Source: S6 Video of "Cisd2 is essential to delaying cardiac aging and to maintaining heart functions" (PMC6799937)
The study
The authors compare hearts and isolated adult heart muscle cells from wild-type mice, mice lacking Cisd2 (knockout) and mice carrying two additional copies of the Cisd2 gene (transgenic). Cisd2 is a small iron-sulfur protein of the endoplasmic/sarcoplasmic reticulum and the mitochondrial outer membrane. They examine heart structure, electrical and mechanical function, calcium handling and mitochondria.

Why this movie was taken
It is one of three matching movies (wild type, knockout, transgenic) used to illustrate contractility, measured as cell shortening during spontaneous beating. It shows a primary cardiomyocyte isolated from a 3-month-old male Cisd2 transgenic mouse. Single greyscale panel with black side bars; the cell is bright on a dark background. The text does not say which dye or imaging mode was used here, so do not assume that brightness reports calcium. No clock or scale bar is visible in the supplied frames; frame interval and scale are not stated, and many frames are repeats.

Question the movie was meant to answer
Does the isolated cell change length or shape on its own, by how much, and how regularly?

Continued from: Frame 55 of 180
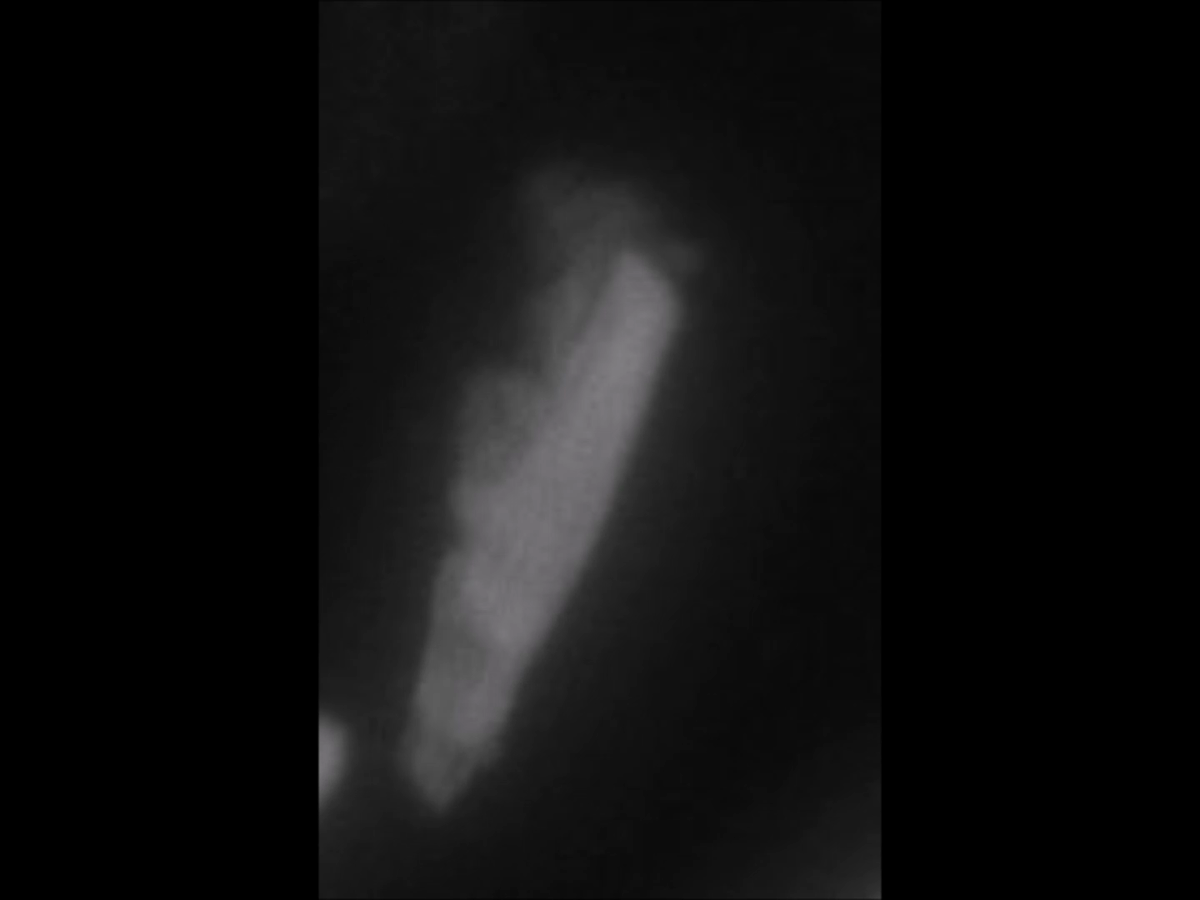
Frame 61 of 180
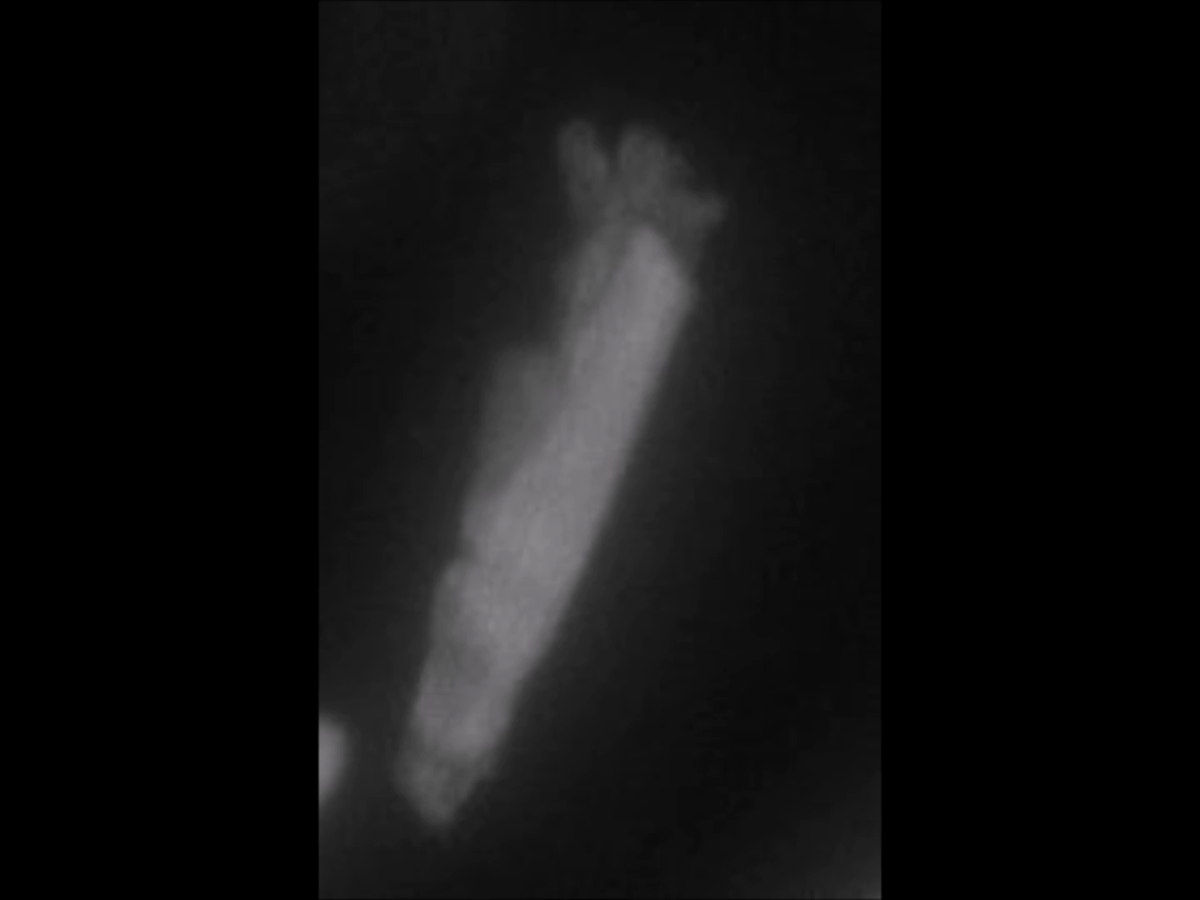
The cell has finished relaxing the half that was still pulling at frame 55. The main rod lengthens by roughly seven percent, nearly all of it between the flank notch and the lobes, and the middle narrows as its bulge subsides. The unforked half, which had already let go, keeps its length and is only carried outward with the notch.

Over the last three samples, the unforked half contracts and releases first, then the lobe-side half does the same. This is the order expected if calcium release and reuptake travelled from the unforked end toward the lobes. A wave is therefore a good guess, but bending or unequal load on the halves could mimic the delay, and sampling is too sparse to measure a speed.

The lobes swing back outward, and their forked shape returns to focus. The sharp change in focus at that end means tilt may account for part of the apparent lengthening. Reversible beating continues, but its regularity remains unproven.

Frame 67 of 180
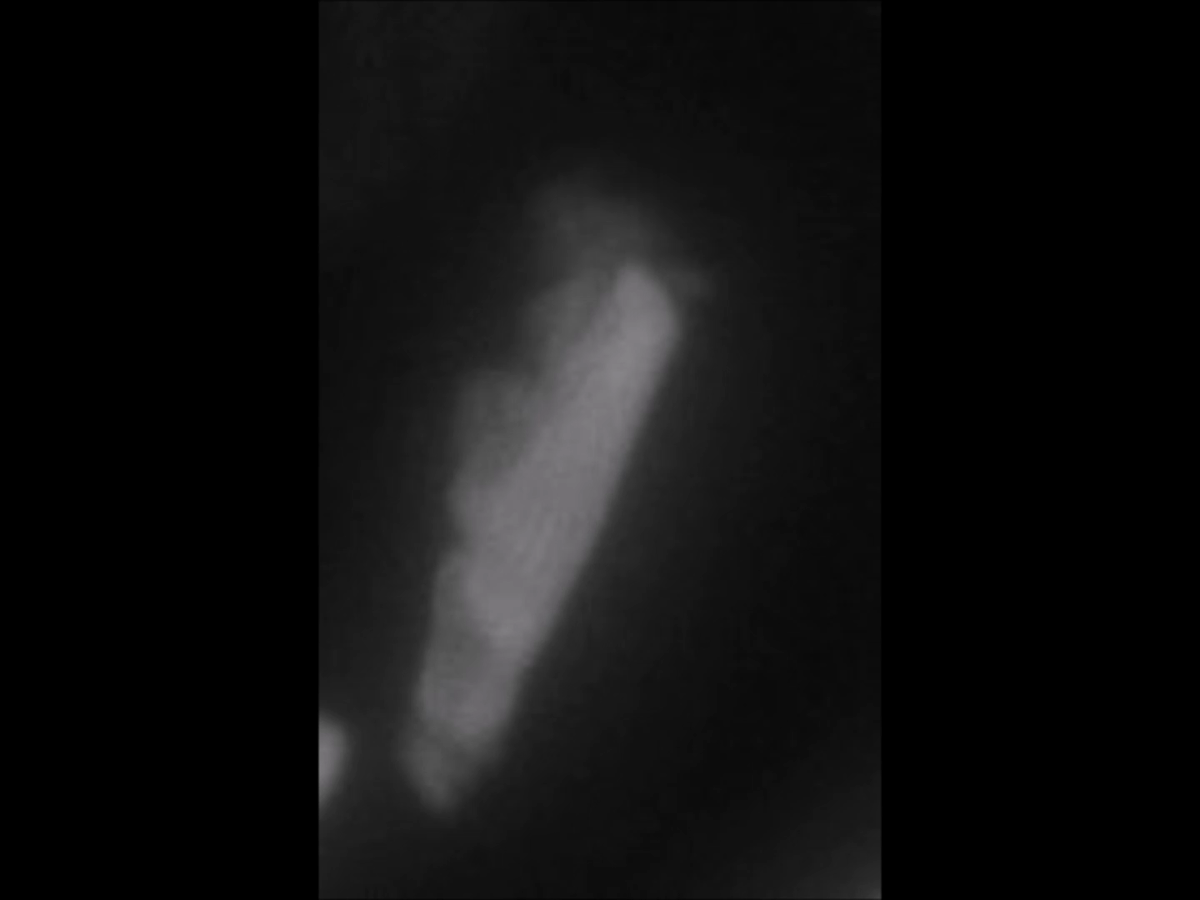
The cell contracts again, this time with the lobe-side half. The main rod is about eight percent shorter than at frame 61, with nearly all the loss between the flank notch and the lobes. That stretch shortens by roughly an eighth and bulges along the notched flank, as expected if its sarcomeres shorten at near-constant volume. The unforked half keeps its length and is drawn slightly inward with the notch.

This resembles frame 55, so uneven contraction recurs. If a calcium wave runs from the unforked end, that half may have twitched and released between samples. Equally, release may have begun on the lobe side this time, so this frame does not confirm the wave direction I proposed.

The lobes move inward farther than the rod's tip, swing sideways and lose their forked outline. The contraction probably tilts them out of focus, and tilt could exaggerate the shortening. Repeated beating gains support; regularity remains unproven.

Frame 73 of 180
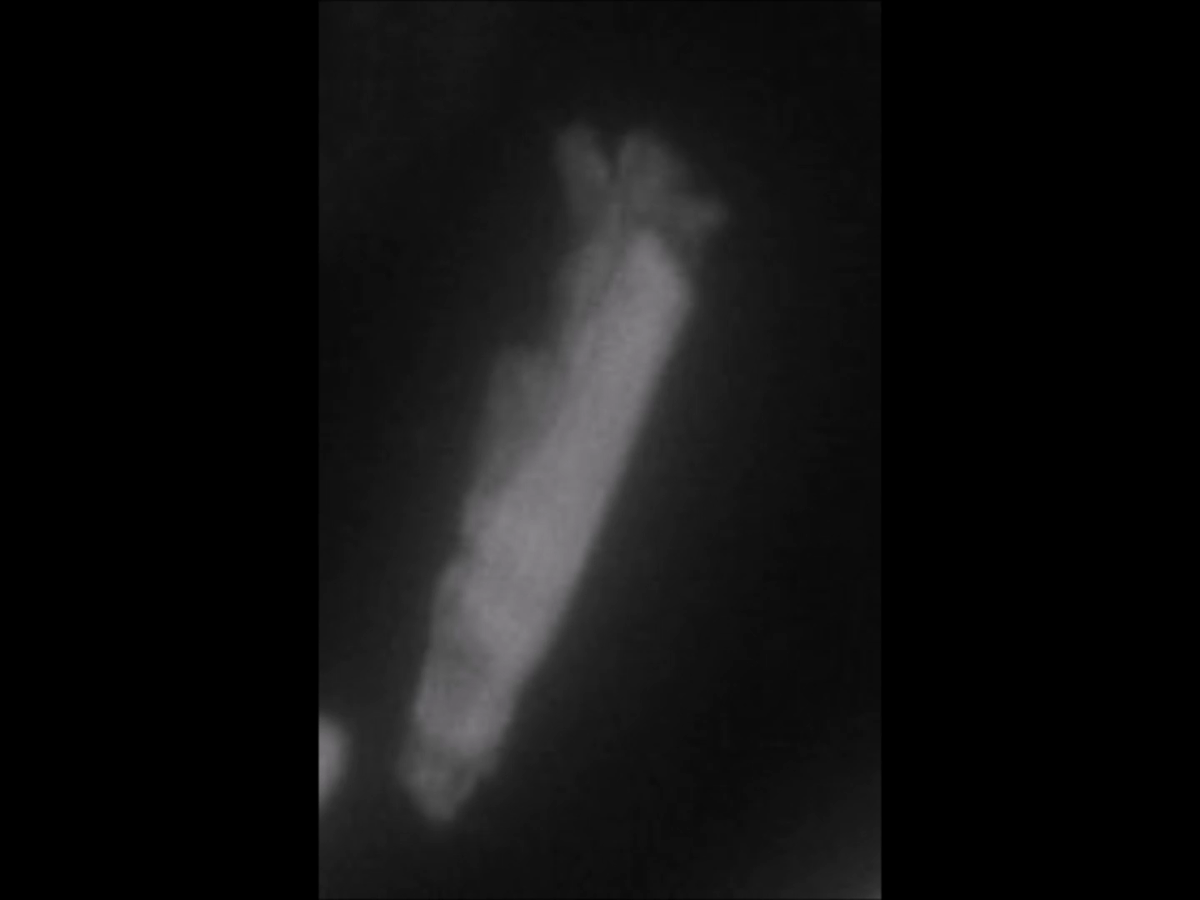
The lobe-side half is relaxing, completing another reversible twitch. The main rod is about seven percent longer than at frame 67. Nearly all the gain lies between the flank notch and the lobes, the stretch that had shortened, and the bulge beside it flattens. Calcium there has probably fallen through SERCA uptake and exchanger export, so cross-bridges detach and elastic recoil, including that of titin, lengthens the sarcomeres.

The unforked half changes little and shifts slightly outward with the notch. It therefore shows no twitch of its own around this beat, although one could fall between samples. Frames 55 to 73 thus support repeated contraction on the lobe side more firmly than a wave starting at the unforked end.

The lobes swing outward and regain their fork, as at frame 61, so some of the apparent lengthening may be the cell levelling back into focus. Alternating short and long states hint at a rhythm, but widely spaced sampling could create or hide one.

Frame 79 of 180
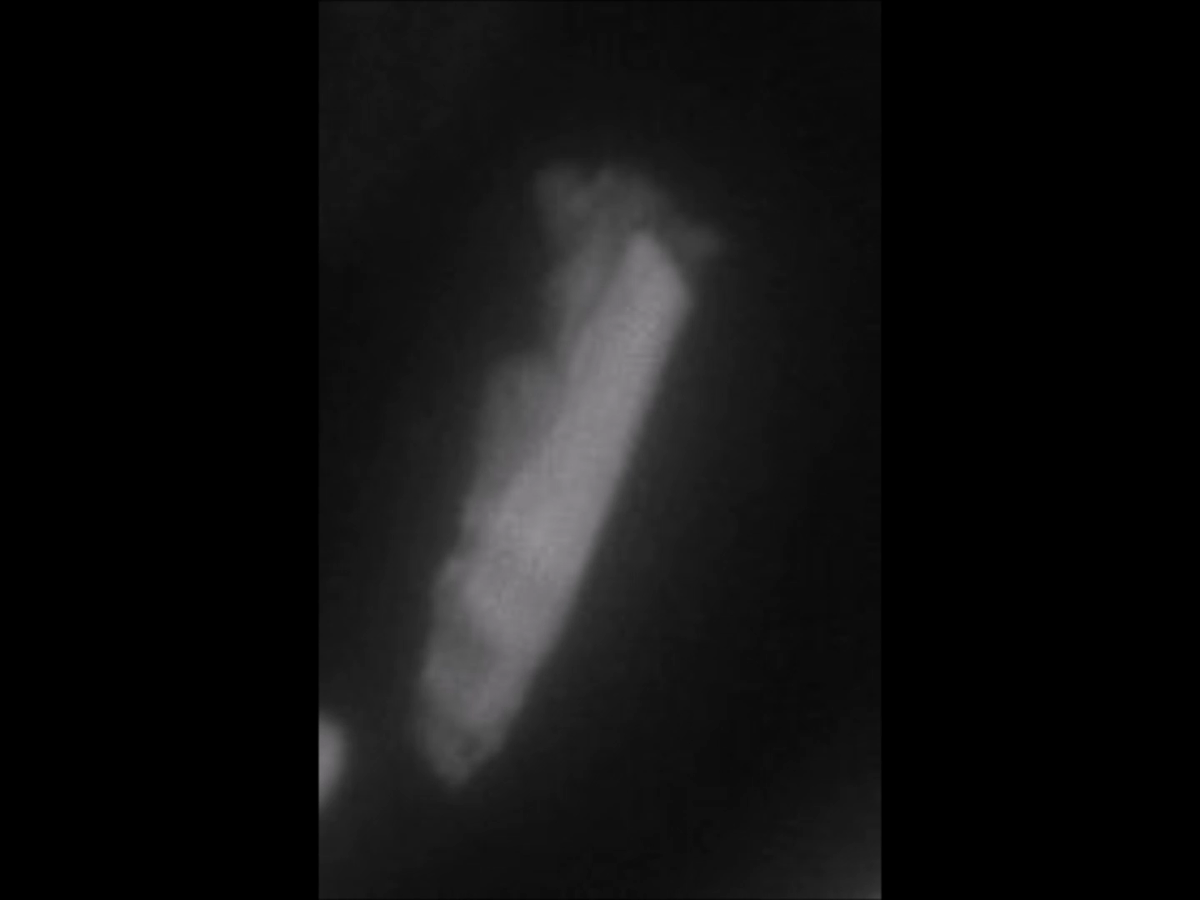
The cell contracts again, now mostly with its unforked half. The main rod is about six percent shorter than at frame 73. Most of the loss lies between the flank notch and the unforked tip, a stretch that shortens by about a tenth, while the lobe-side half gives up only about three percent and the notch and the rod's other tip hardly move. Calcium release has probably activated sarcomeres here while the lobe-side half is largely relaxed or only beginning to pull. Clear widening is not evident this time, so tilting of the dimmer tip may contribute.

This matches frame 49 and shows that the unforked half is still active, restoring some weight to a wave starting there. If so, the lobe side should shorten next as this half releases; independent release sites would not require that order.

The lobes move inward and nearly lose their fork although the rod's adjacent tip stays almost put. That tip therefore cannot simply be carrying them. They may contract themselves, as part of this cell or an attached one, or bend out of focus.

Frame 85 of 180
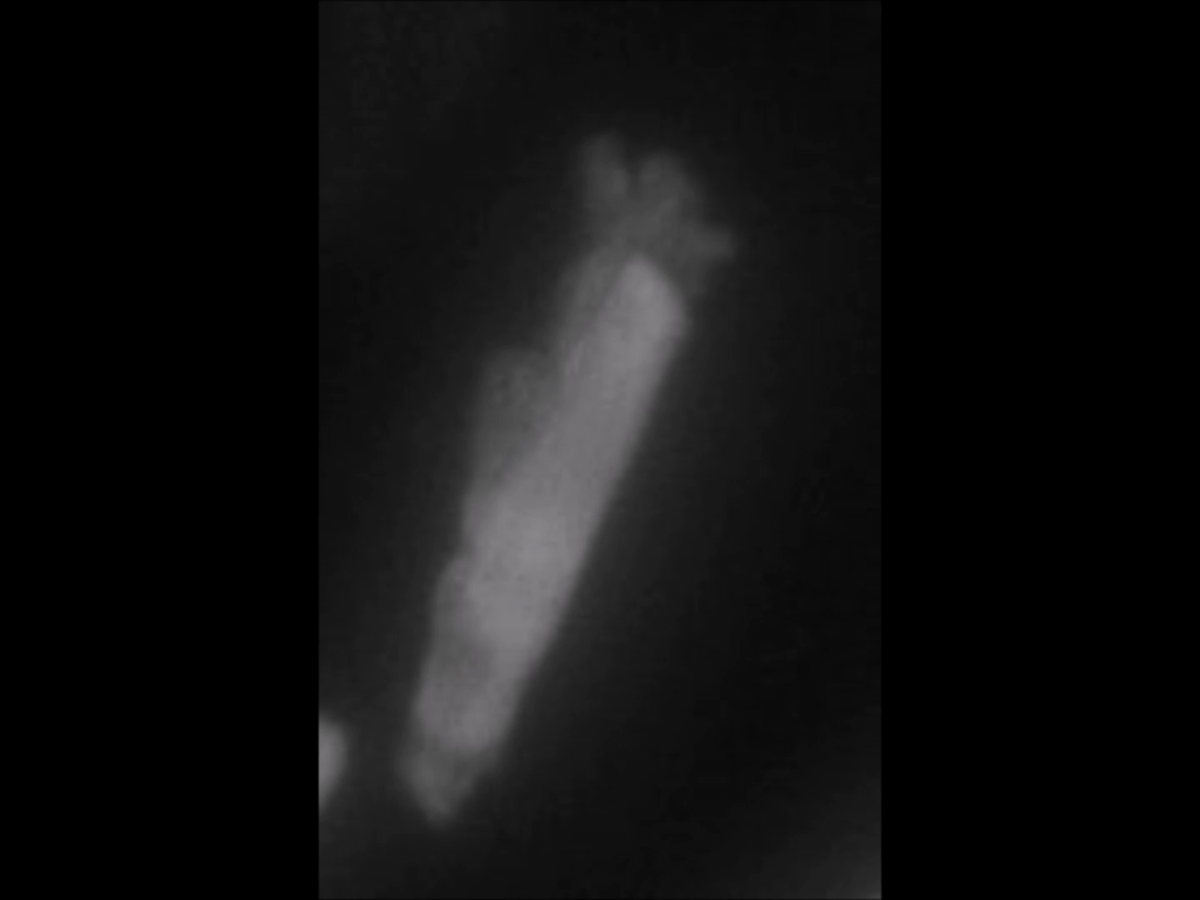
The cell releases its unforked half while the lobe-side half goes on shortening, the order a travelling calcium wave predicts. The unforked half lengthens by roughly 12 percent, undoing its shortening at frame 79. The rod between the flank notch and the lobes had already begun to shorten then and loses about three percent more, leaving it some six percent shorter than at frame 73. Because the notch moves only slightly, sliding cannot explain both changes. Reuptake has probably let cross-bridges detach in one half while released calcium engages them in the other. The clearer handover between frames 49 and 55 makes a wave more likely, though this one is weak and alternating independent release sites remain possible. Overall rod length rises only about three percent, concealing most of this activity.

The lobes spread outward and regain their fork while the adjacent rod tip pulls inward, nearly doubling the gap. They therefore do not simply relax or tilt in step with that half, as frames 61 to 73 suggested. Separate contraction in a branch or attached cell is a stronger possibility, but bending remains unexcluded.

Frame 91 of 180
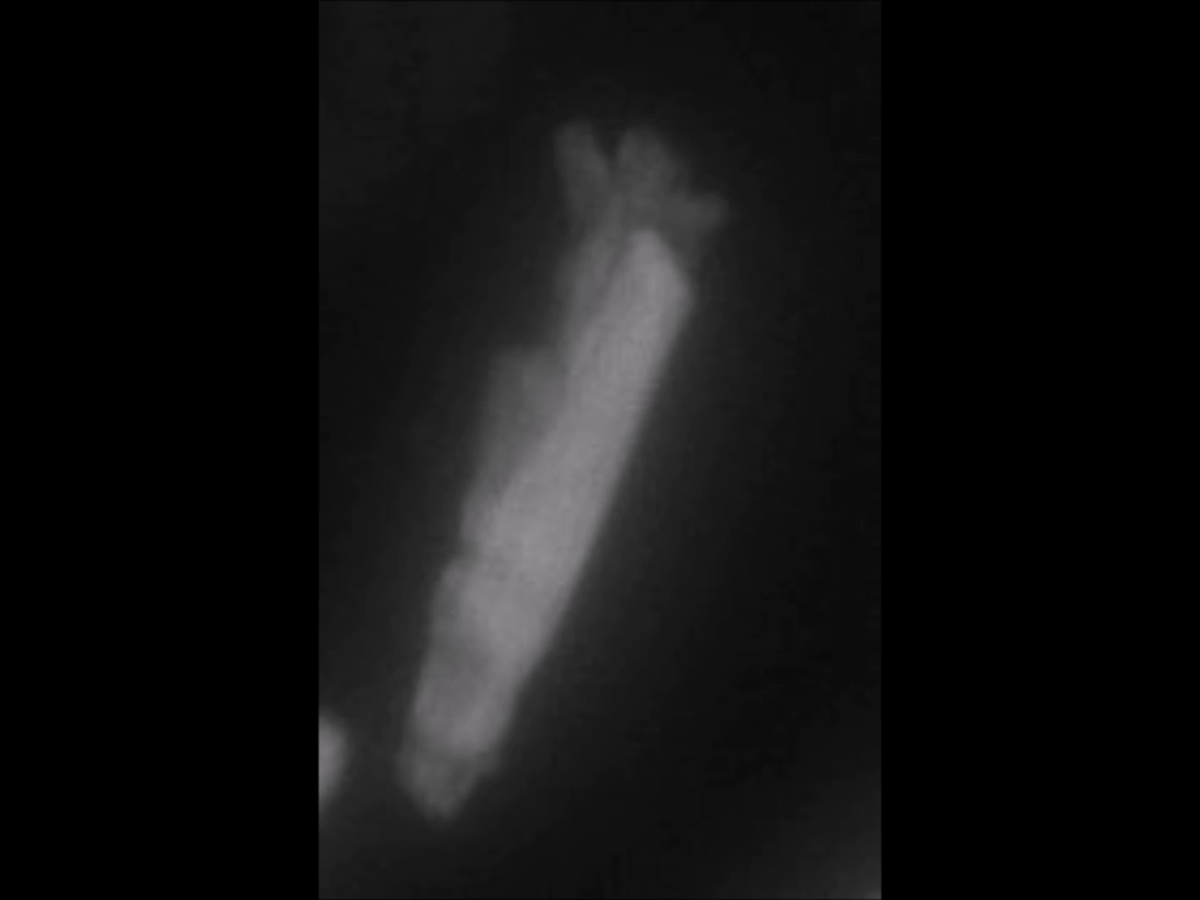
The lobe-side half is now relaxing, completing the handover seen at frame 85. The rod between the flank notch and the lobes lengthens by roughly seven percent, while the unforked half, already released, keeps its length. Calcium there has probably fallen enough for cross-bridges to detach and for titin and the compressed cell framework to push the sarcomeres back out.

From frames 79 to 91 the order is therefore unforked half, then lobe-side half, then release of both, as in frames 49 to 61. This repeat favours a calcium wave that starts near the unforked end, but with no calcium signal and sparse sampling, two sites releasing on their own could give the same order.

The lobes move outward about as far as the rod's tip, swing sideways and regain a sharper fork. Here they follow the rod, which weakens the case I made at frame 85 for separate contraction, although it does not exclude a branch or attached cell with its own timing.

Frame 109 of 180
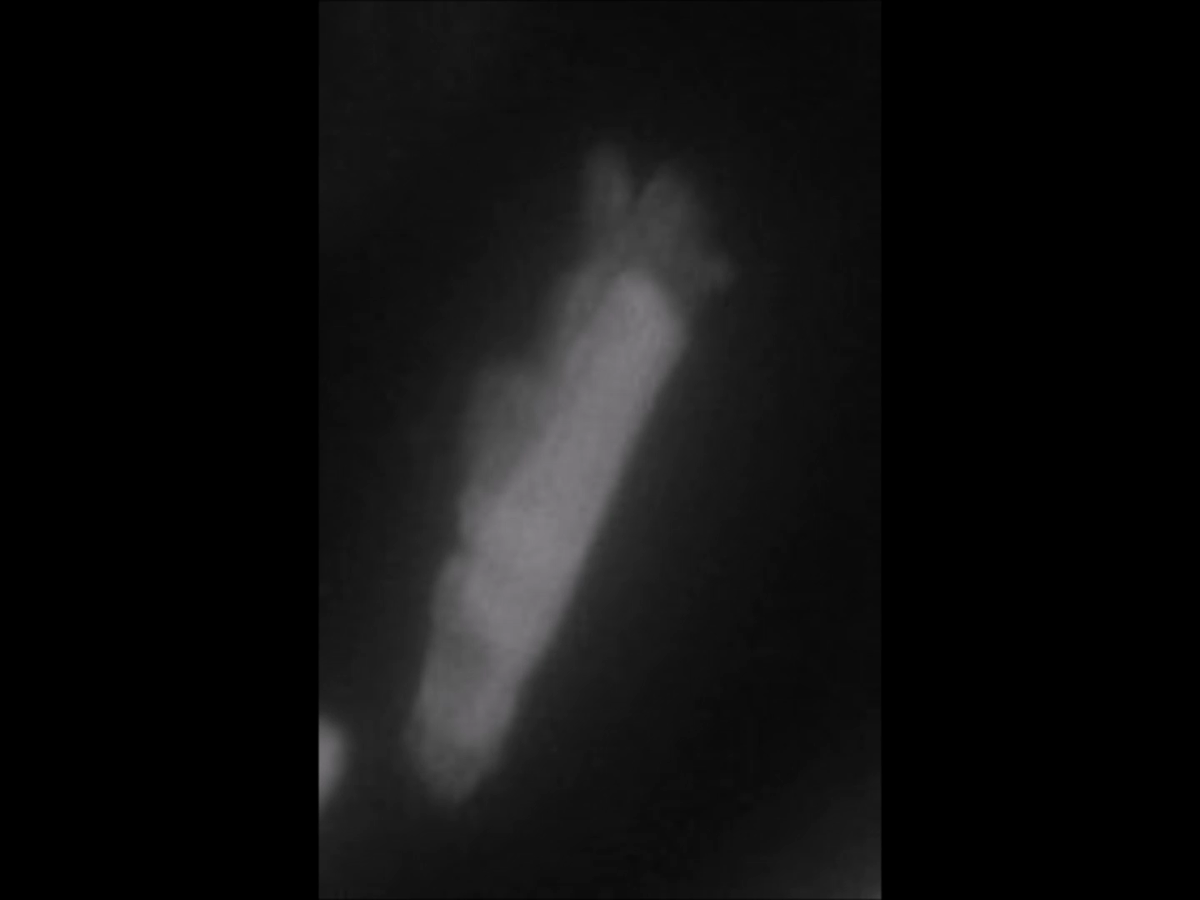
The cell ends this interval in one of its more evenly shared contractions, after its parts move at different times. The lobes act first: they draw inward, swing sideways and lose their fork while the main rod keeps its overall length. The lobe-side half of the rod shortens only a few percent with them, offset by the unforked half, and its tip moves about a third as far as the lobes. They are therefore probably contracting partly on their own, as branches or an attached cell, although bending remains possible. They then spread and regain their fork as the unforked end bends and blurs with almost no shortening. Finally the rod shortens abruptly by roughly eight to nine percent, the lobe-side half by about a tenth and the unforked half by about six percent, with both tips drawn inward.

Calcium is probably elevated along most of the rod at this last point. A wave crossing it faster than calcium is cleared, or a nearly synchronous release, would fit; the handover of frame 85 is not repeated. The lobes now move inward less than the rod tip and stay forked, so losing the fork is not a reliable sign of rod contraction, as I had implied at frame 67.

